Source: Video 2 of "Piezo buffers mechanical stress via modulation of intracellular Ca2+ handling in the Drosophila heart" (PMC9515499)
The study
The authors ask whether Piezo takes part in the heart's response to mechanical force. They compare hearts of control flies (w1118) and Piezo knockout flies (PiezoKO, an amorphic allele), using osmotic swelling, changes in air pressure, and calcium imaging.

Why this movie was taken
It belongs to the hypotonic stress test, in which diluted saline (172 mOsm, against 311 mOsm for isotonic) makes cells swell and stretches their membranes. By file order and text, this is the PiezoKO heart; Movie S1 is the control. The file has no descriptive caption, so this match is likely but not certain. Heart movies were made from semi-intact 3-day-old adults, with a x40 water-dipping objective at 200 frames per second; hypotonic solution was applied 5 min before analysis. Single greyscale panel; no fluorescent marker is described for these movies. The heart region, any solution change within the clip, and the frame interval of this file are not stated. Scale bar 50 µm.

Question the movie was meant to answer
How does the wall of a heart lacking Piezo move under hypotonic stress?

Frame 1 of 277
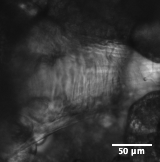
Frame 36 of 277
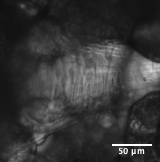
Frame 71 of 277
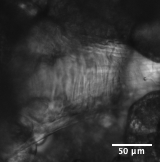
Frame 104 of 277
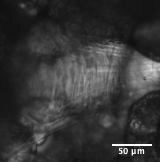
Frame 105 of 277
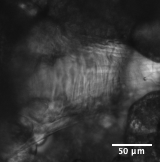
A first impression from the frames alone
One long pause, then a smooth warm-up to a steady rhythm. The frames show no twitch until about frame 148. Fourteen twitches follow, with peak intervals of about 18, 13, 10, 10, 9, 9, 8, 8, 9, 8, 8, 8 and 8 frames. The excess over the final 8 frames falls roughly by half per beat at first (10, 5, 2), which looks more like one variable relaxing toward a set point than random arrhythmia. A warm-up is known for pacemakers recovering from suppression; intermittent conduction block would more readily give missed beats or multiples of a base interval. Inference: the pacemaker itself stops and recovers, perhaps as a pump current, calcium load or depolarisation relaxes beat by beat. One heart cannot link this to Piezo loss or swelling.

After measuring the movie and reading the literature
A stalled fly heart restarts, speeding up smoothly
In one movie cited as showing heart arrest, one fly heart that probably lacks Piezo is still for the first half, then restarts and speeds up smoothly over about six beats to a steady rhythm, a new example of the pause and recovery already described in fly hearts under swelling or pressure.

What cannot be tested comes first. There is one restart in one heart, seen in one segment, with no voltage, calcium or time stamps. The other movie never pauses. Nothing here can test Piezo, swelling or the recovering variable.

What is seen is solid. For 147 of 277 frames the segment makes no beat; then it contracts 14 times at intervals that shorten from about 19 frames to about 8. Two independently tracked regions, the dim end of the tube and a neighbouring fat cell, agree within 0.6 frame for every interval, and the first seven or eight intervals are in strictly falling order. The quiet is not a detection limit: half-size and full-size artificial beats placed in it were recovered 4 of 4 times in both regions, and weaker ones by a template. Tissue does wobble irregularly during the pause, and frame 104 is a whole-field jog; neither has the beat's pattern.

The claimed halving per beat is only approximate. A fixed ratio fits worst over all 13 intervals, but that verdict depends on the first interval alone; without it all three curves fit equally. So one smoothly relaxing variable is possible, not shown. The contraction also shortens, from 7 to 4 frames, as expected at faster rate (established knowledge). Strokes are about 1 µm or less, against several-fold larger motion in the control movie.

Intervals are not multiples of the final one, which speaks against simple dropped beats. The best inference is that the rhythm generator stopped and recovered, but a block from an unseen source that itself speeds up is not excluded. At 200 frames per second the final rate would be 25 per second, against 2.8 reported, so the file must be thinned and real durations are unknown.

The source paper cites this movie for arrest and does not mention the restart. Fig. 4B plots the same kind of event: 2 of 2 traces pause and restart, but only the control speeds up smoothly from the start; the PiezoKO trace is irregular for about 14 beats. This counts against a link to Piezo loss and against smoothness as a rule.

The nearest known result is in wild-type larvae: diastolic pauses and spontaneous restart in hypoosmotic solution, and gradual return to basal rate after pressing (PMC2932686). Pupal hearts released from optogenetic arrest overshoot instead (PMC7324573). What is left as new is one beat-by-beat curve from one adult heart. Its use is a caution: a heart cited as arrested can be caught restarting in the same clip.

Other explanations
1. Conduction block into this segment, with beating elsewhere (about 15%). For: one segment in view; onset order between regions (within about half a frame) gives no wave direction. Against: no beat-like pulse in the pause (4 of 4 injected beats recovered); intervals are not integer multiples. A block from a source that itself speeds up is not excluded.
2. External trigger: gut, body muscle or solution movement holds and then releases the heart (about 10%, may act together with the main reading). For: body-muscle contraction and pressure arrest larval hearts (PMC2932686); irregular tissue wobble here. Against: wobble goes on before and after restart. A solution change within the clip is not documented and cannot be excluded.
3. Uneven sampling or splice (under 5%). For: first contraction is also longer in frames; jog at frame 104. Against: no duplicates or loop; onset speed unchanged.
4. Irregular beating that looks smooth by chance (under 1% for the ordering alone).
5. Piezo loss as cause of the warm-up: untested with one heart, and counted against by Fig. 4B, where the control trace, not the PiezoKO trace, shows it early.

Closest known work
Nearest: PMC2932686 (passages opened), larval Drosophila, wild type. Hypoosmotic solution gives bradycardia, then periodic diastolic pauses (30-40 s in its figure, 32-60 s in text) with spontaneous restart; after a 1-s press, a 25.8 s pause and a gradual return to basal rate in 49.7 s (n = 11). Same: swelling, diastolic pause, spontaneous restart, and gradual return (after pressing). Differs: larva; painless, not Piezo; slower return; some restarts arrhythmic or transiently fast. Left as new here: a beat-by-beat interval curve for one restart in one adult, probably Piezo-null, heart.
PMC9515499 (source, opened): Fig. 4B plots pause, restart and speeding up, clearest in the control.
PMC7324573 (opened): early pupae released from 5-20 s optogenetic arrest overshoot (130-177%), and return at once after 1-2 s; opposite course.
PMC6789470 (one passage read): light-gated chloride channels stop the larval heart; no restart kinetics in that passage.
PMC6981137 (not opened, search result only): human sinoatrial node and overdrive suppression. Warm-up of mammalian pacemakers is textbook knowledge, not tested here.

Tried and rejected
Duplicated or looped frames, cuts: none. Frame 104 as a missed twitch: rejected, the dark corner moves too. Hidden beats in frames 1-147: none, by template at 5-20% and raw tracks at 50-100%; the raw tracks cannot see 20% beats reliably, and the template fails at 50%. Constant ratio per beat: worst of three models on all 13 intervals, but equal to the others once the first interval is left out, so neither accepted nor rejected. Integer multiples of the final interval: no. Onset order: too coarse for a wave direction. Difference peaks in the dim region mixed relaxation with contraction, so stroke half-crossings were used. Literature searches for a beat-by-beat restart curve in insect hearts found none; this covers open papers only.

